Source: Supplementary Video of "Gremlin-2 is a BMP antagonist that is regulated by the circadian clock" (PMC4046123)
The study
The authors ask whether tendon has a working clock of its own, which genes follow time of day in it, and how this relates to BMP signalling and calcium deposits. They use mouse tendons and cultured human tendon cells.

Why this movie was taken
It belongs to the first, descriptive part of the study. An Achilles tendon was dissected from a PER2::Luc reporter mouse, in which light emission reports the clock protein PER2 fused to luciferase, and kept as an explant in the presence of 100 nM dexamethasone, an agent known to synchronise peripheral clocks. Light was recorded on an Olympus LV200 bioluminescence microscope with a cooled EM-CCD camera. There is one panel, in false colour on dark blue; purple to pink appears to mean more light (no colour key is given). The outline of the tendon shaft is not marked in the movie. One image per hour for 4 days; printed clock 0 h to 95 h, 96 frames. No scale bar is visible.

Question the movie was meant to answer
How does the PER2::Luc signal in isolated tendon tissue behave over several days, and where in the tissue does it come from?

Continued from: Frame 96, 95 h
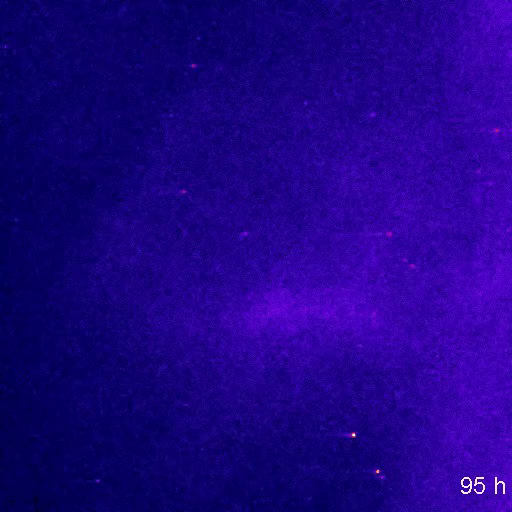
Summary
The tenocytes in this isolated tendon repeatedly build up and clear PER2::Luc. In mammalian cells generally, CLOCK–BMAL1 drives *Per2*, PER–CRY complexes repress it, and PER2 breakdown lets transcription restart; that loop probably produces these waves. The doubling between 0 and 1 h also affects the empty medium and is probably a change in exposure or display. From 1 h the tissue alone brightens, and much of the core is saturated by 7 h. The first wave is probably boosted by dexamethasone, and perhaps by luciferin entry or recovery from dissection. The core's first crest is hidden by saturation, but the rim peaks near 10 to 11 h. Light at the core's centre then falls to troughs near 25, 48 and 71 h, with crests near 37, 57 and 78 h. Troughs lie about 23 h apart and crests 20 to 21 h, so the period is roughly 21 to 23 h. Each later wave starts at the centre and reaches both ends of the core some 2 to 3 h later; beyond the gap, cells crest about 4 to 5 h after the centre. Successive waves weaken, and by 95 h only a faint central glow remains, with no fifth rise.

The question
The movie answers the time course clearly but the source only partly. PER2::Luc rises and falls four times with a near-daily period and declining strength, and no renewed stimulus is reported. Rises at 27 to 37, 50 to 57 and 72 to 78 h, each followed by a fall while the surrounding medium stays constant, are the key evidence. Most light comes from the elongated core, with less from the stretch beyond the gap, the smaller patch and the rim. Separate foci at 19 to 23 and 64 h suggest cells or clusters within tissue. Without a marked shaft, cell marker or scale bar, I cannot assign these regions anatomically or prove that tenocytes emit the light. There is one explant and no dexamethasone-free control; in cultured heart atrium, handling and medium change alone shift the PER2::Luc rhythm (PMC3479129).

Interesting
1. Phase is ordered in space. The centre crests near 37, 57 and 78 h, the core's ends 1 to 3 h later, and the stretch beyond the gap near 41, 61 and 83 h, although the first wave turned within about an hour everywhere it could be read. Regional clocks may separate after a common reset through cell type, matrix or uneven resetting. I am fairly confident of the lag, not its cause. Map phase across several explants, with and without dexamethasone, then separate the regions by cutting.

2. The rim brightens strongly in the first wave, recovers only slightly near 38 h and by 57 h cannot be told from the core's halo. Its cells, perhaps in a sheath, may respond acutely to glucocorticoid without sustaining a rhythm, or may lose viability. Confidence is low because later light may be below detection and the image blurs. Test with a glucocorticoid-receptor blocker, cell markers, viability staining and longer exposures.

3. Each wave is weaker. Cells may drift apart, cycle less strongly, die or lack luciferin; the tissue margin also blurs at least twofold, so some dimming may come from lost focus. I am confident of the decline, but its cause is open. Track single cells with refocusing, replenish luciferin, include a constitutive luciferase control, and resynchronise after 95 h; recovery only after resynchronisation would favour phase drift or weakened clocks.

